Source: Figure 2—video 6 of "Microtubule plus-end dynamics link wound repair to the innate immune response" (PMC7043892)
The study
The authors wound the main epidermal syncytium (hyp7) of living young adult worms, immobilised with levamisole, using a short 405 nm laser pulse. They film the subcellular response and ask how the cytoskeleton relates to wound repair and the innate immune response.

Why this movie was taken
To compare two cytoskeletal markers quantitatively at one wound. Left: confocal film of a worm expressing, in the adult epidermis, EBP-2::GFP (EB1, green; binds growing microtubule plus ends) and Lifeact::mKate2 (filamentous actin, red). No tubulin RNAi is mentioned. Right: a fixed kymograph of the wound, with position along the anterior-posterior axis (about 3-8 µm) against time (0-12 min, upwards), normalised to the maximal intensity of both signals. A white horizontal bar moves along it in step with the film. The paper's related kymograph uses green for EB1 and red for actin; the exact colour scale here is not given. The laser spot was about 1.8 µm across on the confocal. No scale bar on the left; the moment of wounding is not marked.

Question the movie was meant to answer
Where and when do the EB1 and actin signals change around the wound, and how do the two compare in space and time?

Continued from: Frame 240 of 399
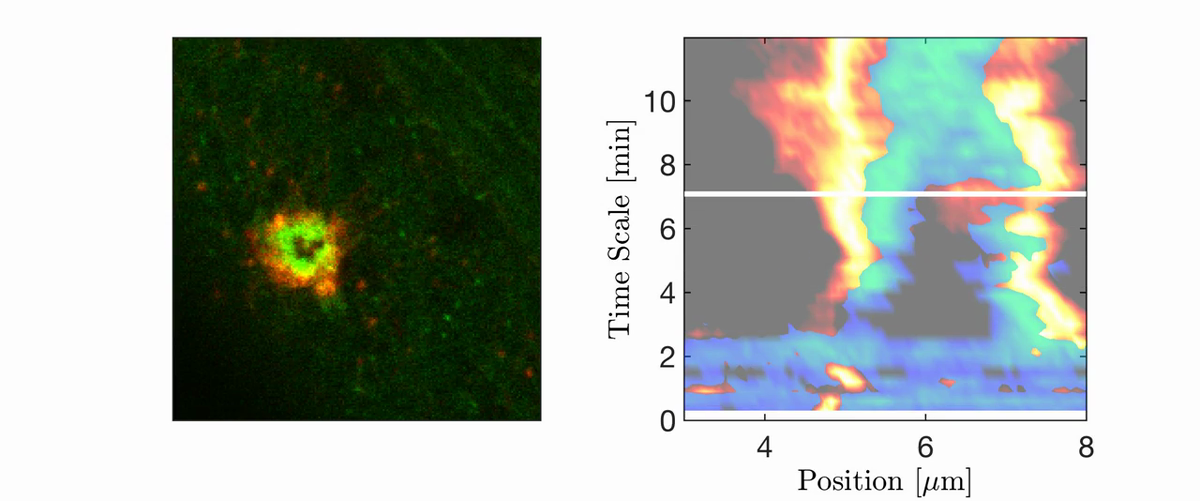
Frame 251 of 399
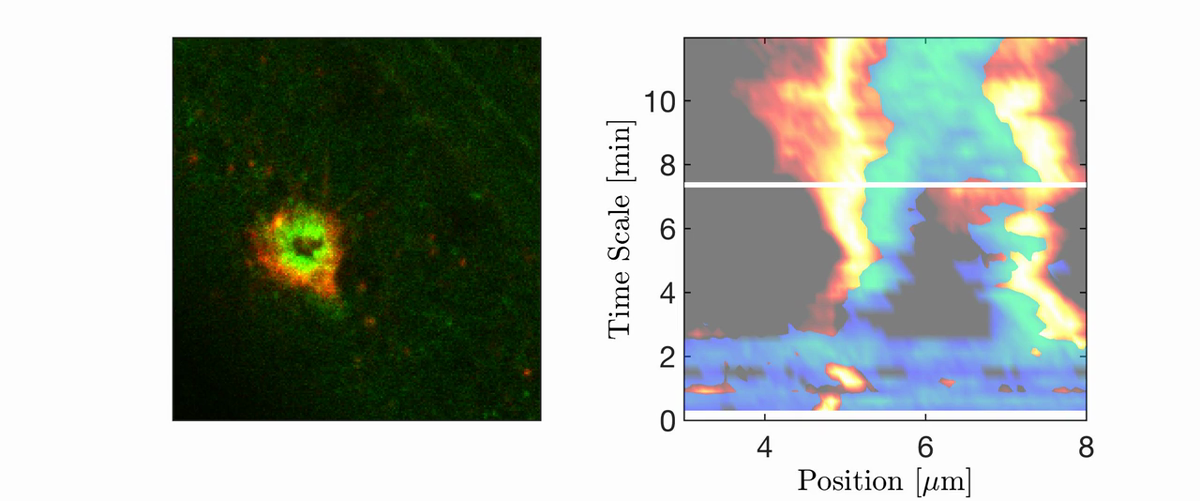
Hyp7 keeps its two-zone rim: plus ends still line the wound margin, while the actin behind them becomes more one-sided. Between about 7.1 and 7.4 min, EBP-2 spreads into a broader, more even collar. On the seam-facing side it now reaches nearly to the outer boundary, where Lifeact is thin. Growing or captured plus ends may be occupying more of the rim's width rather than only its lip.

Actin gathers mainly away from the seam. The rounded Lifeact focus joins the ring as a tapered extension, with faint EBP-2 still beyond it. It occupies the corner that has stood out since about 6 min, so it was probably part of the rim rather than a separate vesicle. Tension along an anchored strand could draw out this shape, but local assembly could too. A fine radial strand on the seam-facing side keeps its place and looks more continuous, favouring a persistent cortical connection there.

The gap becomes more oval without clearly shrinking, and Lifeact inside remains weak. The kymograph places probable EBP-2 filling across it just after this moment.

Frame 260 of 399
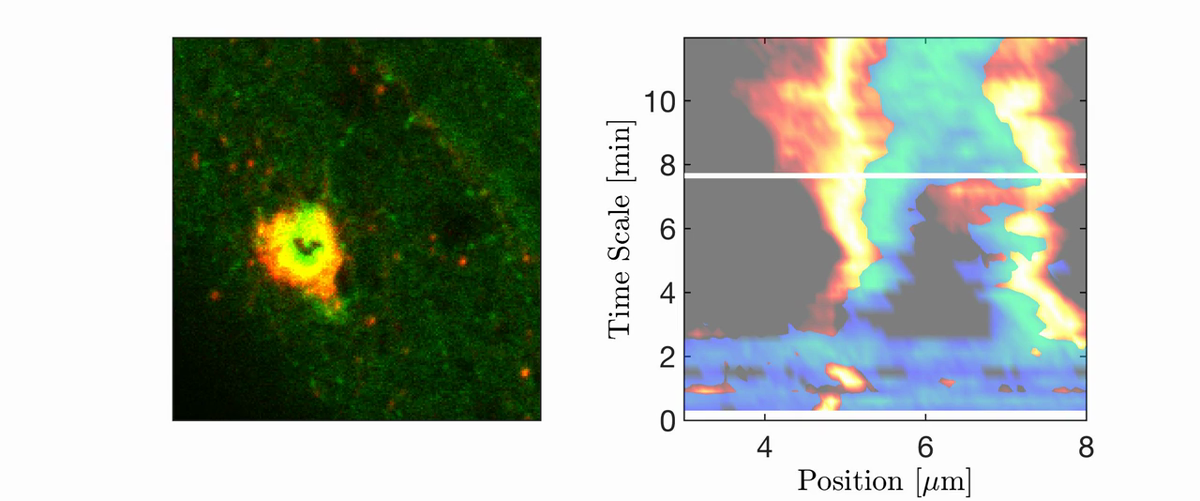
Hyp7 is pinching its gap into a narrow, bent slit, mainly by filling from the inner margin. Between about 7.4 and 7.7 min, an EBP-2-rich lobe deepens from the seam-facing side and an EBP-2 crescent thickens opposite it, while the outer actin outline does not shrink and even widens slightly. This again favours inward extension of the rim over purse-string tightening, with growing or captured plus ends perhaps at the advancing edge. The kymograph agrees, with probable EBP-2 now spanning the centre, although a slit remains in the tissue, so closure is incomplete.

Lifeact and EBP-2 also brighten and appear to overlap through most of the rim, leaving EBP-2 dominant at the inner lip and in one outer sector. The whole field brightens by about half at the same step and the seam-side boundary sharpens; relative to the field, neither marker around the wound gains much. The brightening is therefore mostly imaging, and near-saturation hides the balance of the two markers and may exaggerate the narrowing. The thin seam-facing actin described earlier may likewise have been partly a matter of depth. The tapered extension and fine radial strand persist, supporting lasting cortical connections.

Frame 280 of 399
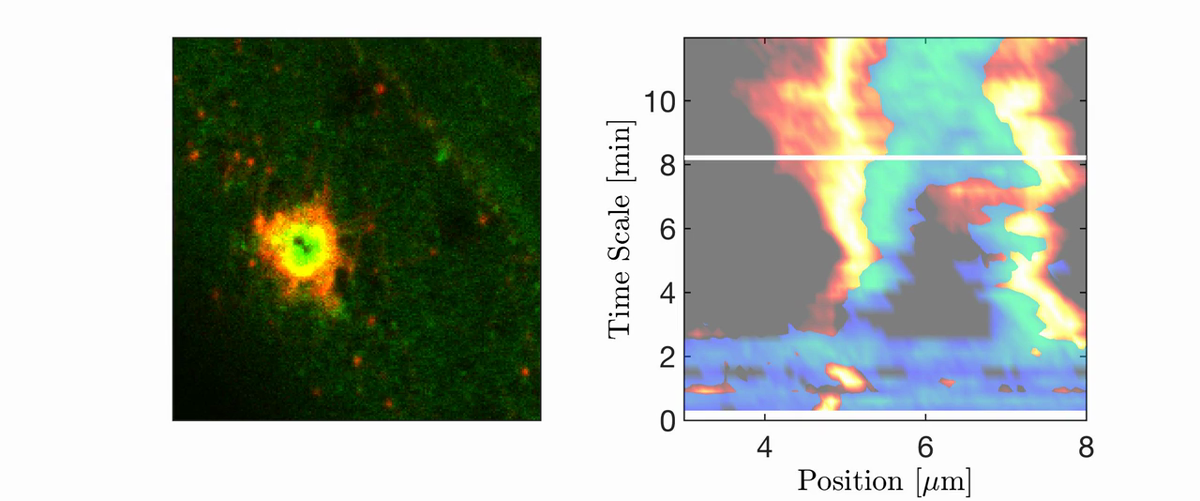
Hyp7 has nearly plugged the puncture with EBP-2-rich material, while actin encloses that core more completely. Between about 7.7 and 8.2 min the bent slit shrinks to two small, dim remnants, and EBP-2 fills the space beside them. The kymograph agrees: probable EBP-2 spans the centre while actin stays on the flanks and spreads outward on one. Infilling therefore still outpaces tightening of the outer ring. Plus ends probably grow or are captured in cytoplasm re-entering the gap, though EB1 accumulating there without growing microtubules would look similar. The frames cannot show whether the membrane has sealed.

Lifeact now replaces EBP-2 in the outer sector where EBP-2 had dominated, restoring the inner-outer order all round. The surrounding cytoplasm dims only modestly, so focus alone hardly explains this local exchange. Actin strands also radiate from several sides, more numerous on the seam-facing side. They could be cortex pulled toward the wound or newly assembled bundles; their direction of movement remains unresolved.

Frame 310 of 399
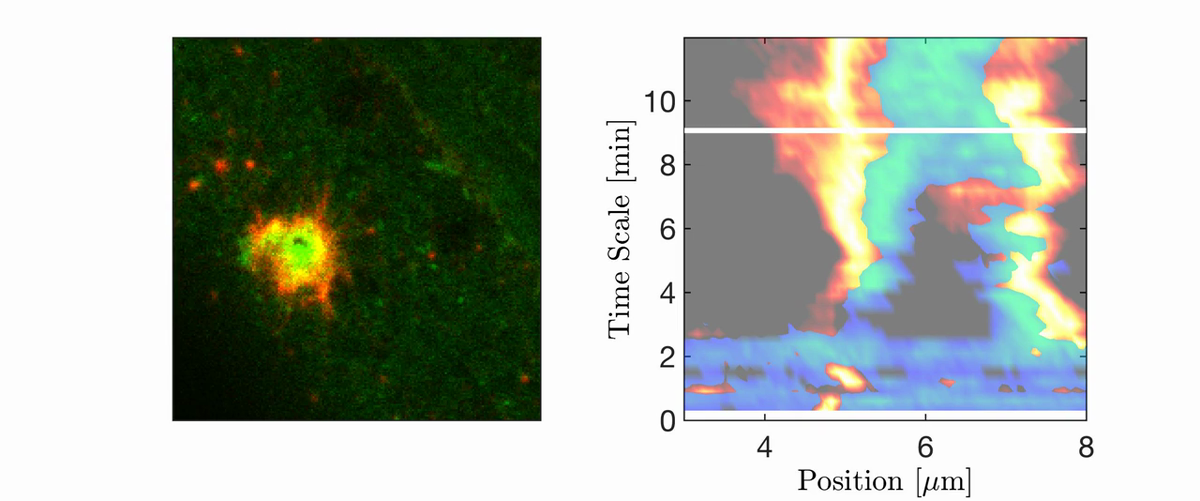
Hyp7 is finishing its plug while the actin around it becomes less regular. Between about 8.2 and 9.1 min the two dim remnants give way to one short, off-centre slit, and EBP-2 fills most of the core, so infilling continues slowly. Whether the membrane has sealed remains unseen.

The bright inner rim looks more compact, and the kymograph's probable actin peak on one flank moves inward, a local inward shift after minutes in which the actin outline stalled and then widened. Yet actin on the other flank spreads outward and the overall outline is only marginally smaller, so this is not a uniform purse-string. Relative to the field, actin around the wound has stopped rising and begins to fall.

Away from the seam, an EBP-2-rich arm runs from the core through a lobe of the actin halo and ends in a patch outside it. It forms early in the interval and persists, which fits microtubules growing through or around loosened actin, or EB1 gathering on displaced cytoplasm. The concentric order restored by about 8.2 min was therefore short-lived. Actin strands still radiate outward, notably a seam-facing spike and a leg at another corner, suggesting lasting cortical connections, though tension is unmeasured.

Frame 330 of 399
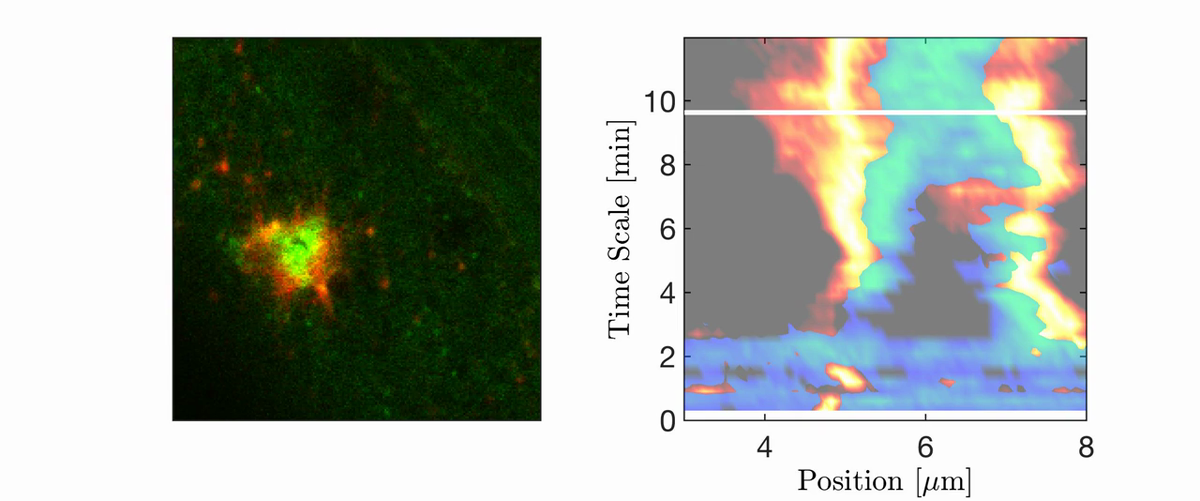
Hyp7 is loosening the dense overlap of its two cytoskeletal systems: EBP-2 concentrates in an irregular central core while it and actin both recede from the rim around it. Between about 9.1 and 9.65 min, core EBP-2 rises relative to the field, but the EBP-2-rich area shrinks. Lifeact fades from the inner rim and remains in a patchy, uneven fringe. EBP-2 lobes pointing toward the seam-facing spike and toward the leg at the opposite corner stand out more clearly, probably because less of the bright rim surrounds them, rather than because the core spreads. Actin may be disassembling. The seam-side boundary fades and faint parallel striations appear near it, so a new depth probably exaggerates the loss, and earlier near-saturation exaggerated the overlap.

The remaining slit thins to a fine curved line without disappearing, so infilling is slow and sealing stays unproven. In the kymograph, one flank's probable actin peak keeps moving inward while the other's stays nearly in place, supporting one-sided tightening.

The leg persists, favouring a lasting cortical connection, but the spike weakens. The EBP-2 arm and its outer patch also fade, so they were less persistent than I suggested, or lie at another depth.

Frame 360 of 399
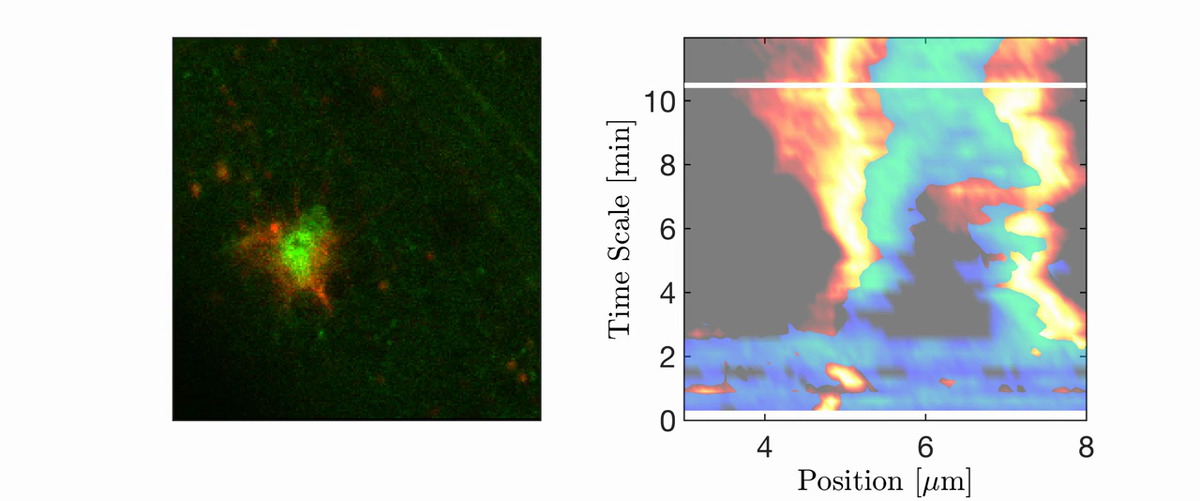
Hyp7 is settling into a compact EBP-2 core within a thinning actin halo, while one part of the core bulges out through it. Between about 9.65 and 10.5 min, a dim EBP-2 lobe comes to extend beyond the actin fringe toward the seam, although its strength relative to the field rises only a little. Microtubules may be extending through a weak point in the actin, or EB1-rich cytoplasm may be pushed there.

Elsewhere the overlap clears: Lifeact fades at the inner rim, leaving a diffuse fringe and a compact spot at one corner that could be an actin focus or a trapped vesicle. Actin around the wound falls by about a quarter even after allowing for the dimming field, while core EBP-2 holds its level. Actin disassembly is therefore plausible, though fine lines sharpen near the seam, so depth contributes. The leg keeps its place as it narrows, and thin seam-facing strands remain, favouring lasting cortical connections.

The slit breaks into small dark spots, so filling is nearly finished but sealing is unproven. In the kymograph, one flank's actin moves inward while the other's spreads outward, which still does not fit symmetric tightening.

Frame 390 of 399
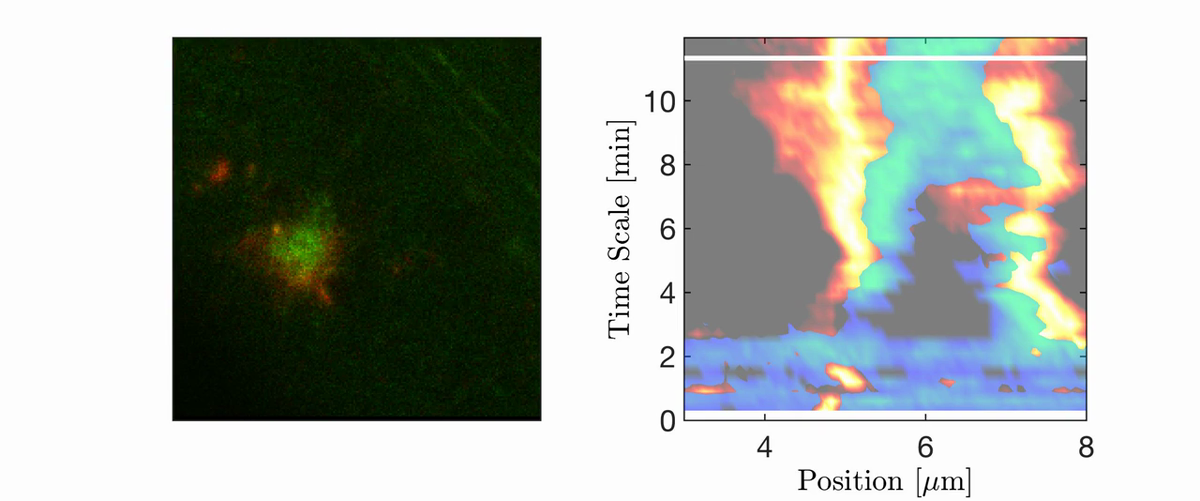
Hyp7 is holding its plug while both markers lose strength there, so the rim may be starting to dissolve. From 10.5 to about 11.0 min the EBP-2 core stays distinct though it weakens, then by about 11.3 min it turns diffuse. Over the interval core EBP-2 and surrounding actin each fall by about a quarter more than the field does. Fewer plus ends may now be growing or captured there, and actin may be disassembling. Uniform bleaching does not explain a loss greater than the field's, but puncta blur and the seam-facing strands vanish, so focus loss could explain part of it. One punctum cluster outside the wound stays bright, which also favours a depth change over bleaching alone.

The EBP-2 lobe toward the seam softens into a faint haze but does not weaken relative to the field, so it loses its outline rather than its signal. The leg persists, but the corner actin spot loses Lifeact intensity.

The core's dark spots are no longer distinct, consistent with nearly complete filling, though blur could hide a remnant and sealing is still unproven. In the kymograph EBP-2 still spans the centre; the outward-spread actin fringe withdraws on one flank, while inward movement on the other stops and slightly reverses.

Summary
Hyp7 is a syncytium, so it repairs a puncture by reorganising its own shared cytoplasm. It looked intact until about 1.7 min, with scattered EBP-2 spots and Lifeact puncta. A patch of both markers appeared at about 2.0 min, and by 2.5 min an EBP-2 collar lined a dark gap inside a diffuse actin halo. Repair then ran in two phases. From about 2.8 to 4.5 min the rim compacted: the actin outline narrowed by about a quarter, the EBP-2 edge of the gap by more than a third, and actin became a continuous ring. After that the actin outline stalled, then widened by up to a fifth, while the gap kept narrowing from its inner edge. The shifting EBP-2 lining fits plus ends growing, being captured and turning over. An EBP-2-rich core nearly plugged the gap by 8.2 min, and the last slit was lost from view by 11.3 min. Relative to the field, actin peaked at about 8 min and declined, while core EBP-2 rose until about 10 min. Field-wide brightness steps of about half, at 2.3, 4.0, 5.9 and 7.6 min, are imaging changes, not responses. Membrane sealing was never visible, and no perturbation shows that either system drives closure.

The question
Partly answered. Both signals began to gather at about 2.0-2.3 min (frames 60-70). EBP-2 formed a recognisable collar by 2.5 min (frame 80) and its rise around the wound paused at about 3.1 min, whereas actin compacted at 3.4 min (frame 110), closed into a ring by 4.0-4.5 min (frames 130-150) and kept accumulating until about 8.2 min (frame 280). EBP-2 lay inside and actin outside; the broad overlap at frames 200 and 260 is partly near-saturation. EBP-2 finally occupied the centre, flanked by actin (frames 280-390), as the kymograph also suggests. The spatial order is clear, and other films of this study show the same EBP-2 centre inside actin. The order of first recruitment is not: images are 17 s apart, the wounding moment is unmarked, and in the other films EBP-2 gathers first at some wounds and actin at another. One wound, one kymograph line, an unstated colour scale and the brightness steps limit quantitative comparison.

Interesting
1. Inward compaction of both edges (2.8-4.5 min) gives way to infilling inside a ring that no longer shrinks (about 4.8-8.2 min). A purse-string could fit the first phase but not the second. In this epidermis the actin ring depends on CDC-42 and Arp2/3 and is restrained by myosin (PMC7855202), so polymerisation could drive both. Fairly sure of the two phases, unsure of the forces. Test with z-stacks of a membrane marker and cytoplasmic dye, laser-cutting the ring, and lowering Arp2/3 or myosin.

2. EBP-2 becomes a dense central core and outlasts the actin peak. It could be growing plus ends, or EB1 held in re-entering cytoplasm. Sure of the enrichment, unsure of the cause. Test with fast comet tracking, labelled tubulin, FRAP, and an EBP-2 mutant that cannot bind microtubules.

3. One actin extension, the corner leg, keeps its direction from about 6 to 11.3 min, while the seam-facing spike lasts only about 2 min and early spurs less than a minute. The leg may be an anchored cortical connection under tension. Moderately sure of its persistence, low confidence in tension. Test by cutting it and measuring recoil, and by imaging hemidesmosome markers.

